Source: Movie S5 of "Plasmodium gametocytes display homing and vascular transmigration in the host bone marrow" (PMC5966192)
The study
The authors use the rodent malaria parasite Plasmodium berghei and intravital microscopy of anaesthetised mice to study where gametocytes, the stages transmitted to mosquitoes, are found in host tissues and how they behave there.

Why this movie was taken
It is part of the description of gametocyte behaviour in different tissue compartments. Purified gametocytes are filmed in a UBC-GFP mouse, which expresses GFP (green) under the ubiquitin promoter in all tissues; vessel walls in various organs can be seen by their GFP. Parasites are red (mCherry in the parasite cytosol); each gametocyte lies inside a red blood cell. Printed labels: P, parenchyma (outside vessels); S, sinusoids; IV, intravascular space. The legend does not name the organ; the related text concerns bone marrow and spleen. Single panel, one field of view. The printed clock runs from 0.0 to 39.8 s over 200 frames, about 0.2 s apart. Scale bar 20 µm.

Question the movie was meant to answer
Where are the gametocytes relative to the labelled compartments, and what does each one do over the recording?

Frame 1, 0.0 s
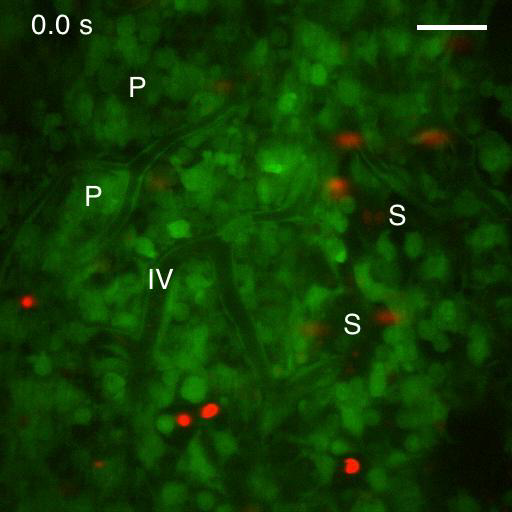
The tissue is a blood-forming or blood-filtering organ, probably bone marrow or spleen, where densely packed, rounded GFP-expressing host cells surround a network of vessels. Thin GFP-positive walls, presumably endothelium, line the narrow branching vessels (IV), while the sinusoids (S) open as wider, irregular spaces. Both lumens look dark, probably because plasma carries no GFP and mature red cells retain little. In other work, sinusoids carry slow blood and let cells cross their walls, and immature *P. falciparum* gametocytes accumulate outside vessels in human marrow. Each *P. berghei* gametocyte here sits inside a red cell, so its movement reflects both parasite and host cell: flow would carry it along a lumen, adhesion or trapping would hold it, and deformation or active migration might let it cross a wall.

At the start, gametocytes occupy more than one setting. Compact, strongly mCherry-positive parasites, including a close pair, lie among host cells away from the labelled sinusoids, probably in parenchyma, although small vessels there could be missed. Others border the sinusoids, and two faint mCherry spots lie within the upper one. Several near the sinusoids look stretched and diffuse, which could mean motion during scanning or a position out of focus. One frame cannot show which gametocytes are held and which are moving.

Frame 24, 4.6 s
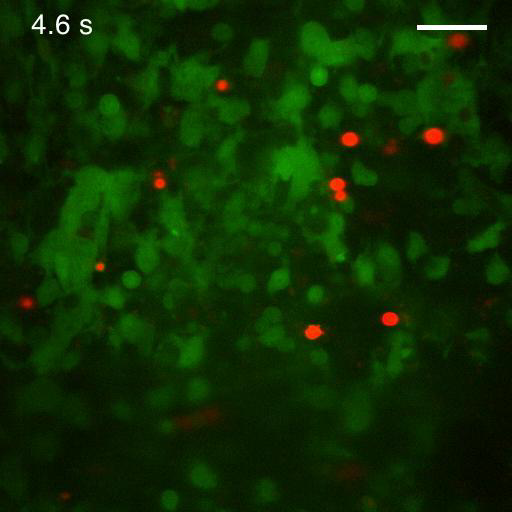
Two gametocyte populations separate within the first seconds: residents hold their places while blood carries other infected red cells past them. Compact mCherry-positive bodies show briefly along a vessel beyond the upper residents at 0.2, 0.4, 1.0, 1.2 and 1.4 s, and one lies at the edge of the lower sinusoid at 0.6 s only. At 3.2 s a body sits between the GFP-positive walls of the labelled limb (IV) of an arched vessel, at 3.4 s one lies at the limb's base, and at 3.6 s one lies in a branch joining that base. They could be one cell moving at about 100 µm/s or separate cells glimpsed in turn; either fits flow rather than crawling. The lumen is clear by 4.4 s, so nothing lodged.

The residents keep the same neighbours for 4.6 s. The tissue swings partly out of the vessel plane at 1.6–1.8 s and fully by 4.6 s, probably with breathing; the blurred parasites sharpen into compact bodies as the lower pair fades. Their stretched outlines at the start were therefore mainly defocus, not flow. The gametocyte next to the upper sinusoid resolves as two touching bodies, and two others still flank the lower sinusoid. Adhesion, trapping or a position outside the vessel could hold them.

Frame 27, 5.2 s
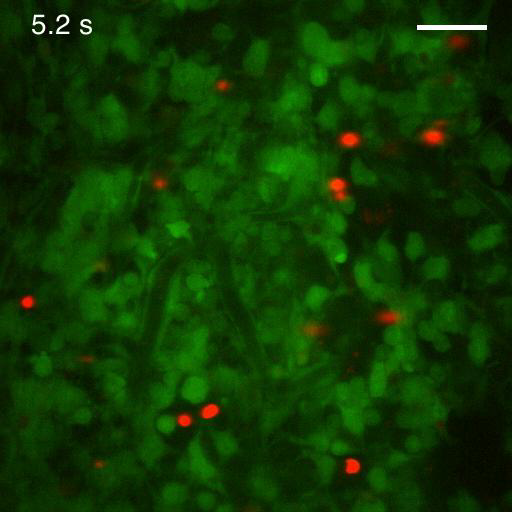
The gametocytes stay in place while the tissue returns toward its opening depth. The narrow vessels and their thin GFP-positive walls reappear over 0.6 s, consistent with a reversible breathing movement or other displacement, not vessel remodelling. The parasites flanking the lower sinusoid blur and stretch again without travelling along it, which supports defocus over flow. The lower pair sharpens again beside the same rounded host cell, one body round and the other oval, so these gametocytes never left; they lie nearer this vessel plane than the sinusoid-flanking ones do.

Keeping the same neighbours through this displacement shows that these gametocytes move with the tissue. Those among host cells are probably held by close packing outside vessels, while those at the sinusoid edge could be adherent inside or lodged just outside. Because the edge parasites and vessel walls focus at different depths, this plane cannot decide which. Nothing here shows active migration or wall crossing, and the interval is too short to exclude slow movement.

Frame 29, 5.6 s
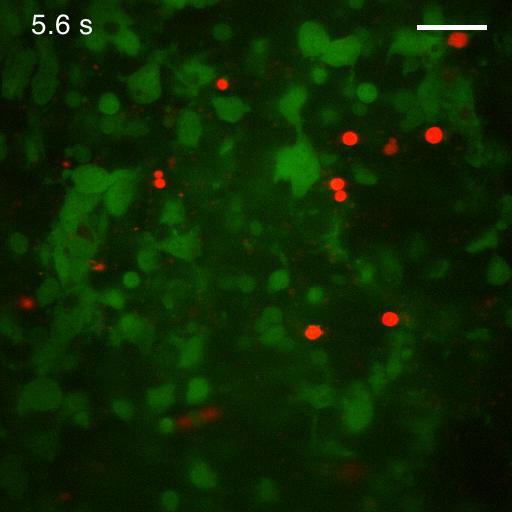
The resident gametocytes still hold their places while the tissue swings back to the plane seen at 4.6 s. The jump takes about 0.2 s and comes roughly 1 s after the last one, which fits breathing. The parasites beside the lower sinusoid and those near the upper one sharpen in place into rounded bodies, while the lower pair and vessel walls defocus. The larger bodies measure about 4–5 µm, consistent with mature gametocytes nearly filling their red cells; smaller ones could be younger or cut off-centre. Another parasite, among host cells away from the sinusoids, resolves into two touching bodies. A large GFP-positive cell with processes, perhaps a macrophage or stromal cell, lies near the upper pair without touching it.

One infected cell behaves differently. At 5.4 s a compact mCherry-positive body, about 4.5 µm long, appears beside or inside a thin-walled vessel beyond the upper residents, absent at 5.2 and 5.6 s. Bodies were glimpsed at nearly the same place at 1.2 and 3.6 s, so blood flow probably carried this one through as well, although the plane was shifting around it.

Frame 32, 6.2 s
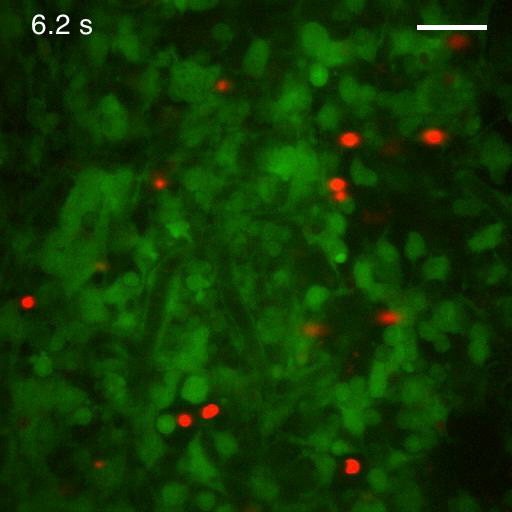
The gametocytes remain resident through another breathing-like swing: they hold for 0.2 s, then the tissue returns to the vessel plane by 6.2 s, about 1 s after its last visit. The movement probably begins partway through the 6.0 s scan, because cells in its later-scanned part refocus while those scanned earlier do not.

The lower pair sharpens beside the same round host cell. Farther along, a gametocyte that was only a blur at 5.6 s resolves in place with a notched outline, perhaps a pigment- or nucleus-rich area lacking mCherry, or an off-centre cut. It joins the held population, whereas the narrow vessels that reappear contain no obvious parasite. The left sinusoid-edge parasite now overlaps GFP signal, so a host cell probably lies close to it, though blur could mix the two.

The body glimpsed at 5.4 s is not evident, which is compatible with passage in blood but does not prove it.

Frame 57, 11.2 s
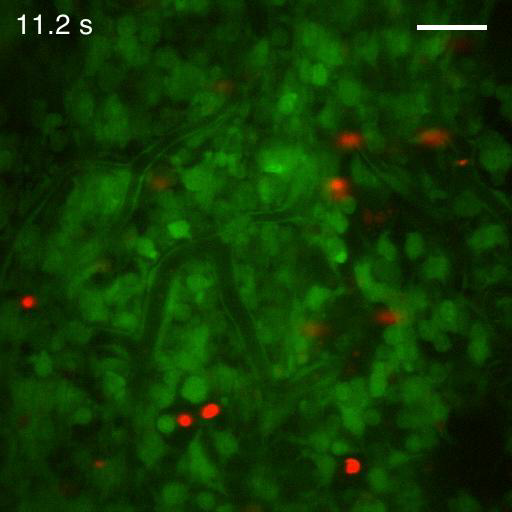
Blood flow keeps carrying infected red cells through the narrow vessels while the residents stay held. At 8.4 s an mCherry-positive body drawn out to about 13 µm lies along the branch that joins the base of the arched vessel's labelled limb (IV), and it is gone by 8.6 s. At 10.2 s a small body sits in the crown of the arch, and at 11.0 s a compact one, flattened across the lumen, lies between the walls of the IV limb. By 11.2 s the arch is open and empty, so none of them lodged.

These shapes suggest a direction. The image is built line by line, so a cell moving with the scan is drawn out and one moving against it is flattened (PMC6610068). The drawn-out body in the branch and the flattened one in the IV limb both fit flow from the branch into that limb and on toward the crown.

Other bodies appear along the vessel beyond the upper residents at 9.2, 9.8, 10.2, 10.6 and 11.2 s, and one shows at the lower sinusoid's edge at 7.2 s only. The residents keep the same neighbours for another 5 s; the touching pair resolves at 8.8 s, then blurs in place as the vessel plane returns.

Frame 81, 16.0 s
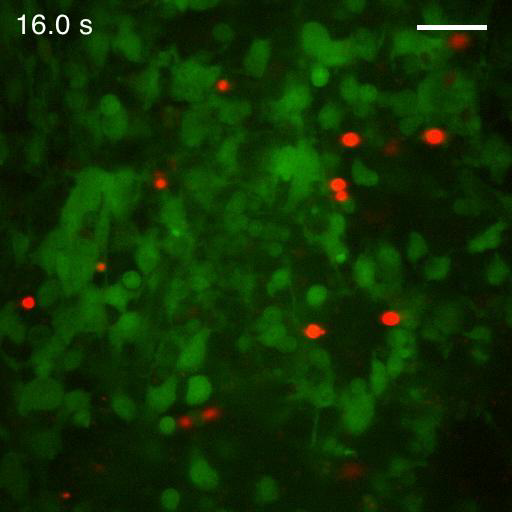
Two gametocyte populations now stand clearly apart: one held in place, the other passing through blood vessels. In the arched vessel, flattened mCherry-positive bodies lie at the base of the IV limb at 11.6 s and farther up it at 13.6 s, and the lumen is empty at 12.2 and 14.4 s. At 15.0 and again at 15.4 s a body sits in the crown, and at 15.2 s one lies far back in the branch that feeds the limb. If the last two are one cell, it covered over 60 µm within 0.2 s, roughly 400 µm/s; two cells in succession would look the same. Either way nothing lodges.

The vessel beyond the upper residents shows bodies at 11.4, 12.4, 13.8, 14.4, 14.6 and 15.2 s, too many and too scattered along it to be one steadily moving cell. Two lie together beyond the lower sinusoid at 12.6 s, and a blurred one lies within the lower sinusoid at 15.0 s only.

The residents keep their neighbours for nearly 5 s more. By 16.0 s the touching pair, both lower-sinusoid parasites and several smaller ones among host cells resolve in place as the tissue leaves the vessel plane. Flow through nearby vessels leaves them undisturbed, consistent with adhesion or an extravascular position.

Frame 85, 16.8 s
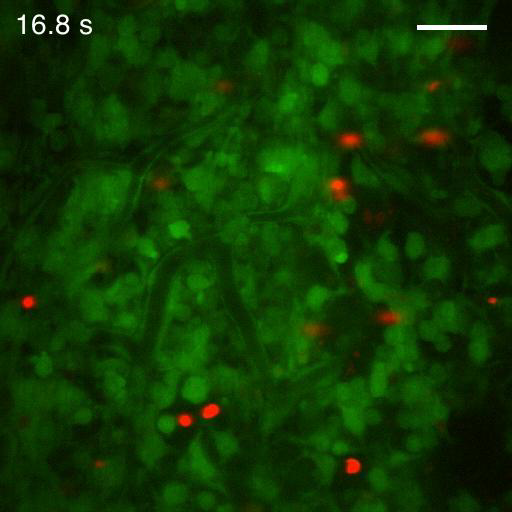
Two mCherry-positive bodies appear between 16.6 and 16.8 s while the vessel walls are coming into sharper focus, and blood flow probably brought both. One is slanted and elongated, beyond the upper resident gametocytes, where bodies also showed at 9.8 and 15.2 s; the other is small and compact, beyond the lower sinusoid, near where bodies showed at 3.6 and 12.6 s. Sites that fill and empty repeatedly fit vessels carrying traffic better than stationary parasites coming into focus. Both bodies are smaller than the residents, so they could be infected cells cut off-centre or caught in transit.

The residents are held through a large displacement: GFP-rich tissue dims at 16.2 s, then the vessel plane returns by 16.6–16.8 s. The touching pair separates into two bodies and blurs again in place, so its apparent merging is optical. The arched vessel again shows empty lumens. In the upper sinusoid, two faint spots recur at 16.6 and 16.8 s much as at the start, perhaps a held, out-of-focus cell.

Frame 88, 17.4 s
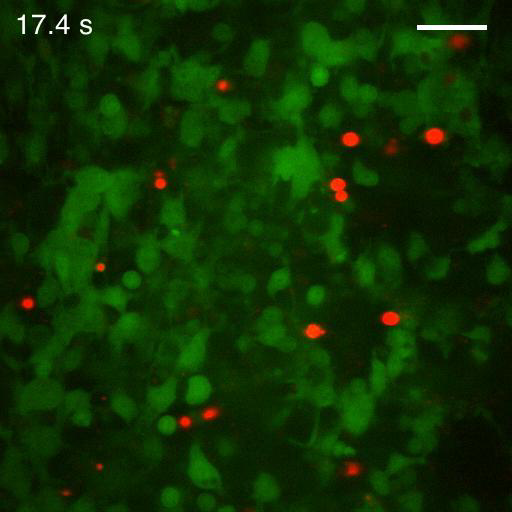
Blood flow has probably carried another infected cell through the arched vessel. At 17.2 s a very small mCherry-positive body, about 2 µm long, lies between the GFP-positive walls of the IV limb, on the course used by the bodies seen at 11.0 and 13.6 s. That lumen was empty at 16.8 s. Its small size suggests a cell caught at its edge, so it is a weaker sighting than those two. By 17.4 s the tissue has swung out of the vessel plane, so its exit cannot be checked.

The two bodies seen at 16.8 s were probably transient too. When the vessel plane returns at 17.2 s, the compact one beyond the lower sinusoid is missing. The slanted one lingered faintly at 17.0 s, then is gone from that spot. Another body appears about 10 µm away beside an upper resident at 17.2 s, possibly the same cell moved along.

The residents stay fixed and sharpen in place by 17.4 s. One sinusoid-edge parasite now shows a point toward the dark space, perhaps deformation of its host cell, but without displacement or crossing.

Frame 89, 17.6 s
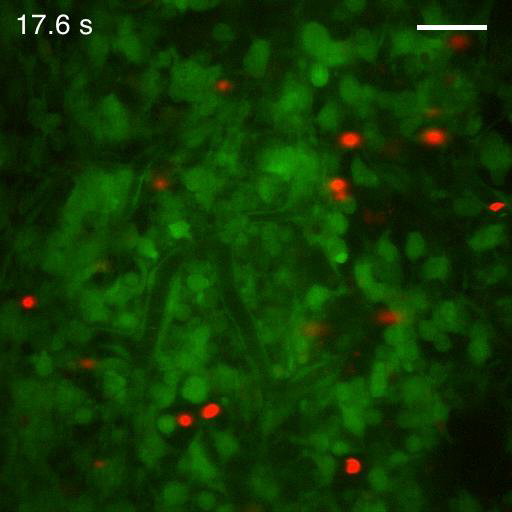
Blood flow has probably cleared the small body from the arched vessel. The vessel plane is back at 17.6 s, and both dark limbs between their thin GFP-positive walls are empty, so the body seen in the IV limb at 17.2 s did not lodge there. Leaving a limb roughly 35 µm long within 0.4 s would need only about 90 µm/s, already faster than crawling. A dim mCherry-positive body lies in the branch that feeds the limb, on the course used at 15.2 s, so another infected cell is probably on its way.

A sharp, slanted mCherry-positive body about 5 µm long now lies far beyond the upper touching pair, beside a thin GFP-positive line that may be a vessel wall. It lies near the place where a body showed at 3.2 s, so transit is likelier than a stationary parasite brought into focus.

The residents hold position. The touching pair and both lower-sinusoid parasites blur in place, and the point on one of them is no longer resolved, so deformation remains unproven. The notched resident sharpens again at its earlier site.

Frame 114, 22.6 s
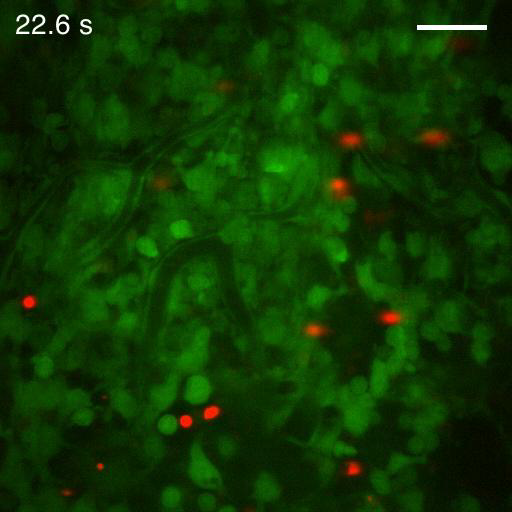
Blood flow is now clearly carrying infected red cells through the arched vessel, and it shows their direction. At 18.6 s a flattened mCherry-positive body lies high in the IV limb. At 19.2 s another flattened body lies under the crown while a streak about 12 µm long, longer than any resident, follows the end of the other limb and trails off for nearly 20 µm more; the vessel is empty at 18.4 and 20.0 s. A small body sits near the crown at 21.4 s, a faint trace over 15 µm long fills part of the far limb at 21.8 s, and the visible lumen is clear by 22.6 s.

Flattening where cells move against the scan and stretching where they move with it (PMC6610068) fits flow up the IV limb, over the arch and down the other limb. Such strong distortion needs speeds near the scan's own progress, so the cells probably travel at several hundred micrometres per second, far beyond crawling. The two bodies at 19.2 s are probably two cells, although one very fast cell could be scanned twice.

Beyond the upper residents bodies keep appearing and vanishing, two at once at 18.6 s. The residents keep their places, and both lower-sinusoid parasites sharpen as the plane shifts again.

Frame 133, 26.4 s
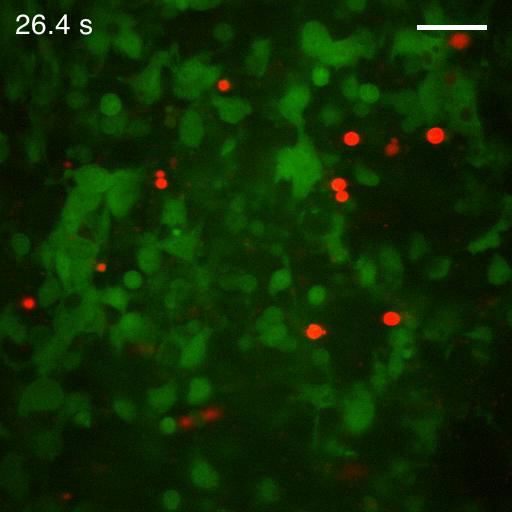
Blood flow delivers a run of gametocyte passages, one of them exceptionally clear. At 23.8 s an mCherry-positive body about 8 µm long and 5 µm wide nearly fills the far limb of the arched vessel, its long axis along the lumen. It is absent at 23.2 and 24.4 s, with the walls similarly sharp, so refocusing cannot explain it. This size suggests a whole infected cell, partly stretched because it moves with the scan; squeezing in a narrow lumen could add to the shape. At 23.6 s a body lay in the feeding branch, about 80 µm back; if it is the same cell, it travelled at roughly 500 µm/s.

Other bodies follow the same course: at the base of the IV limb at 23.0 s, in the branch at 24.2 s, high in the IV limb at 24.6 s and near the crown at 25.0 s. At 23.8 s a round GFP-positive cell, probably a leukocyte, also sits in the IV limb and is missing from neighbouring views, so host blood cells probably share this route. The lumen is open again at 25.8 s, so none lodged.

By 26.4 s the tissue has left the vessel plane and the residents sharpen in place. One lower-sinusoid parasite again points toward the dark space, as at 17.4 s, so this is a stable outline or an adjoining small body rather than progressive crossing.

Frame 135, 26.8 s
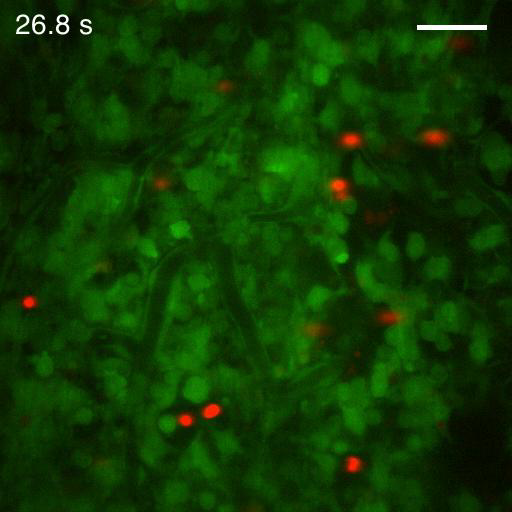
The resident gametocytes stay held while the tissue swings back to the vessel plane, and the arched vessel is clear. At 26.8 s both dark limbs are empty between their thin GFP-positive walls. The lower pair and the notched resident sharpen in place by 26.6 s, while the sinusoid-edge parasites blur; the pointed outline on one is lost without any displacement.

One traveller probably appears: a thin mCherry-positive body about 4 µm long at 26.6 s lies outside the IV limb, in the branch that feeds it, and is gone by 26.8 s. Bodies crossed this branch at 3.6, 8.4 and 24.2 s, so flow explains it better than a stationary parasite crossing focus, as a small body below it probably is, since it fades in place.

Faint mCherry spots recur in the upper sinusoid, as at the start and at 16.6–16.8 s, and others persist in the lower sinusoid for 0.2 s. Infected cells may therefore be retained or moving slowly inside sinusoids, although autofluorescence or debris remains possible.

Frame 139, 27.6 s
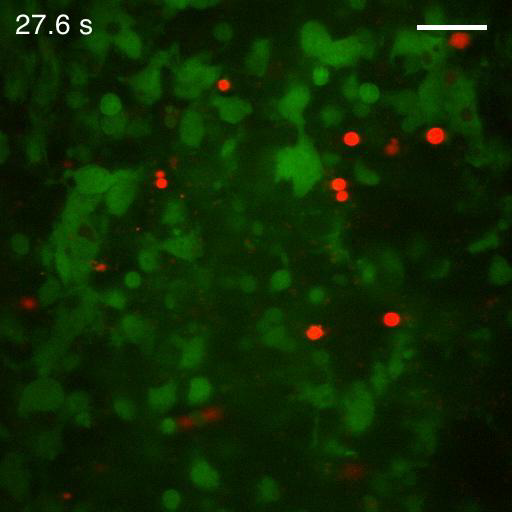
Blood flow probably carries more infected cells along the vessel beyond the upper residents. A thin mCherry-positive sliver at 27.0 s is followed at 27.2 s by a sharper body about 5 µm long, roughly 6 µm away along a thin GFP-positive wall; it is gone by 27.4 s. One cell would be moving at about 30 µm/s, but a similar pair at 1.0 and 1.2 s stepped the opposite way along this vessel. Successive cells caught at different points are therefore as likely, and neither speed nor direction can be read here.

The arched vessel is sharp and empty at 27.2 s. The far limb bends at its base toward the lower sinusoid, so the two may connect.

The spots inside both sinusoids stay put from 26.8 to 27.2 s, favouring retention over flow. As the tissue then leaves the vessel plane, the residents round up in place. The pointed outline returns at 27.4 s and nearly vanishes at 27.6 s, so it depends on the plane and is not evidence of crossing.

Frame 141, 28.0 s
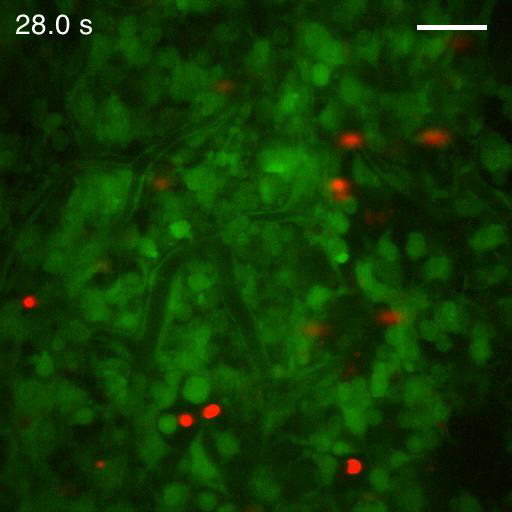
Blood flow has probably cleared the infected cell seen at 27.2 s. With the vessel plane back at 28.0 s, no compact mCherry-positive body remains along the thin walls beyond the upper residents, so true passage now explains its loss better than the change of plane. The arched vessel is also open and empty along both limbs, with no new traveller visible. Traffic here is intermittent, and transits between scans could be missed.

The residents stay held as the tissue swings back, starting partway through the 27.8 s scan. The lower pair and notched resident sharpen in place while the sinusoid-edge parasites blur. The upper touching pair focuses together with the large GFP-positive cell with processes, so they share a layer separate from the narrow vessels, but a gap still separates them.

Faint spots recur inside both sinusoids after this full swing. This favours retention there, although autofluorescence or debris remains possible.

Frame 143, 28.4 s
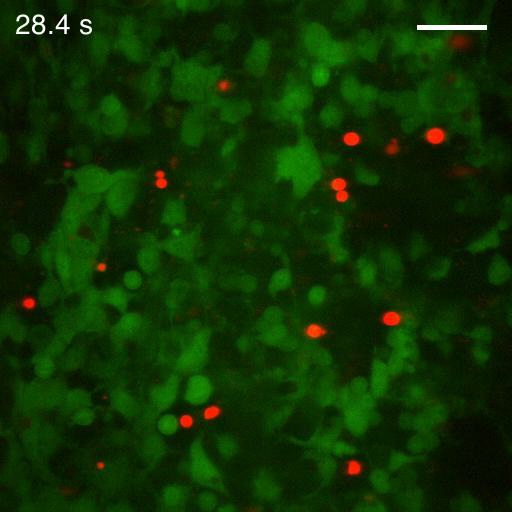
Blood flow probably carries another gametocyte-infected cell through the arched vessel, this time fast. At 28.2 s a faint, thin mCherry trace follows the bend of the far limb for about 30 µm inside its GFP-positive walls; that limb was empty at 28.0 s. The trace keeps to the lumen and is much longer than any resident gametocyte, so motion during the scan explains it better than a lodged cell. Such stretching needs a cell that nearly keeps pace with the scan as it sweeps that limb, so the speed is probably several hundred micrometres per second, although several cells in file could leave a similar trace. By 28.4 s the tissue has left the vessel plane, so clearance of the limb cannot be checked.

The residents stay held beside this fast flow, and sharpen in place by 28.4 s. The faint spots in both sinusoids also keep their places at 28.2 s, consistent with retention or much slower flow there. A thin point on one upper resident at 28.2 s is gone by 28.4 s, so a passing cell or the focus change is likelier than active extension.

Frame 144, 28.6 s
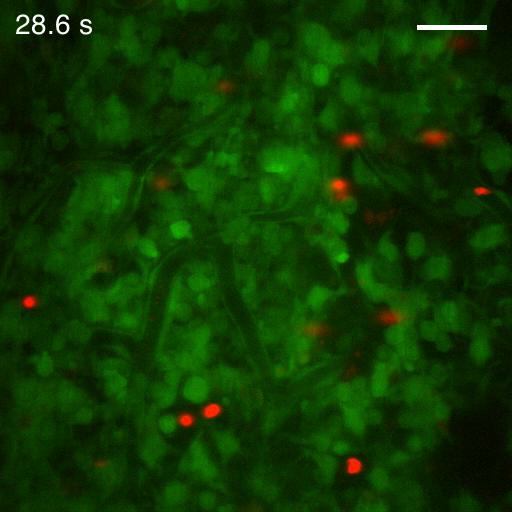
Blood flow has probably cleared the fast traveller from the arched vessel and brought another infected cell into the vessel beyond the upper residents. With the vessel plane back at 28.6 s, both dark limbs of the arch are open and empty, so whatever left the long trace at 28.2 s did not lodge there.

Beyond the upper residents, a sharp mCherry-positive body about 4–5 µm long and 2 µm wide lies at the end of a thin GFP-positive wall. No compact body was seen along these walls at 28.0 s in a similar plane, so arrival by flow explains it better than refocusing. Its slimness could reflect squeezing, an off-centre cut or motion during the scan; one frame gives no speed.

The residents stay held. The touching pair and both lower-sinusoid parasites blur in place, the lower pair and notched resident stay sharp, and faint spots recur in the upper sinusoid.

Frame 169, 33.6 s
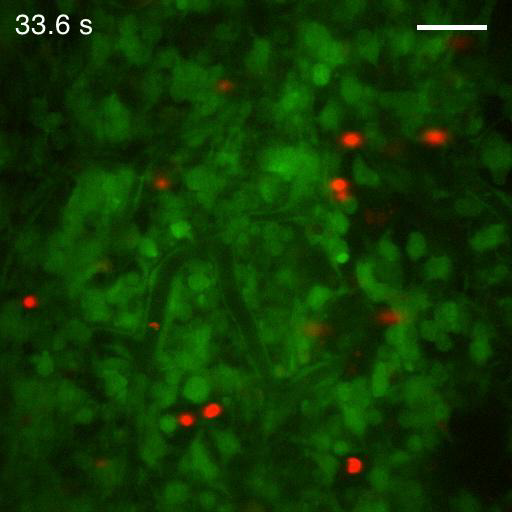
Blood flow now sends an infected red cell through the arched vessel fast enough to smear it along the far limb. At 31.6 s a bright mCherry streak about 24 µm long and 4–5 µm wide curves from the crown down that limb, filling the space between its GFP-positive walls; the limb is empty at 31.4 and 31.8 s. A cell of 5–8 µm stretched this far must nearly keep pace with the scan, probably at 500 µm/s or more. Flattened bodies lie near the base of the IV limb at 30.8 and 33.6 s, the last about 3 µm long and probably newly arrived, which fits flow up this limb and down the other.

Beyond the upper residents, the body seen at 28.6 s is gone by 29.4 s. Others appear at 30.0–30.4, 31.8, 32.0 and 33.4 s, so several cells probably follow this vessel, one perhaps slowing near 30 s. At the lower sinusoid's edge a faint body at 29.4 s brightens by 30.6 s and is gone by 30.8 s, perhaps an infected cell in slower sinusoidal flow.

The touching pair blurs by 32.0 s and resolves again by 33.6 s without displacement. The faint upper-sinusoid spots keep their place for all 5 s, strengthening the case for retention, though autofluorescence remains possible.

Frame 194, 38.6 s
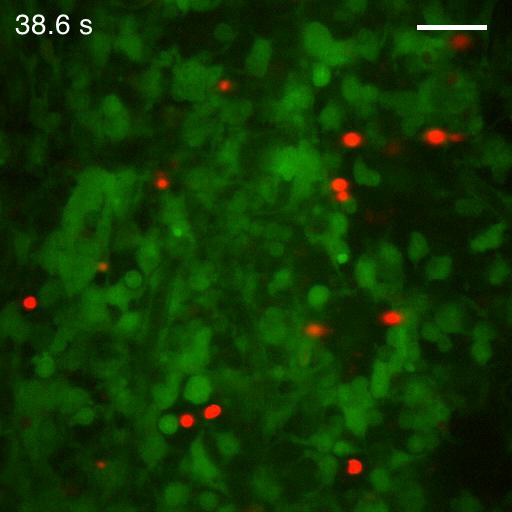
Blood flow drives the densest traffic so far through the IV limb of the arched vessel. The body near its base at 33.6 s, or a second cell, is still there and brighter at 33.8 s, and a fragment lies higher up at 34.2 s; the lumen is then clear until 35.4 s. Flattened mCherry-positive bodies return near the top of the limb at 35.6 and 36.8 s, in its upper part at 37.4 s, near the top again at 38.0 s and at the base at 38.2 s. At 37.0 s two curved bodies, each about 5 µm wide, lie about 4 µm apart along the vessel, probably two infected cells in file, although one image split by motion is possible. The lumen is empty between sightings, at 36.0 and 37.8 s, so these cells pass rather than lodge.

The residents keep their places for another 5 s, and by 38.6 s the tissue has left the vessel plane, so the touching pair and the sinusoid-edge parasites sharpen in place. A small body now adjoins the outermost upper resident; it could be a passing cell or a stationary neighbour newly in focus. The upper sinusoid's faint spots stay put but dim with this swing, placing them nearer the vessel plane.

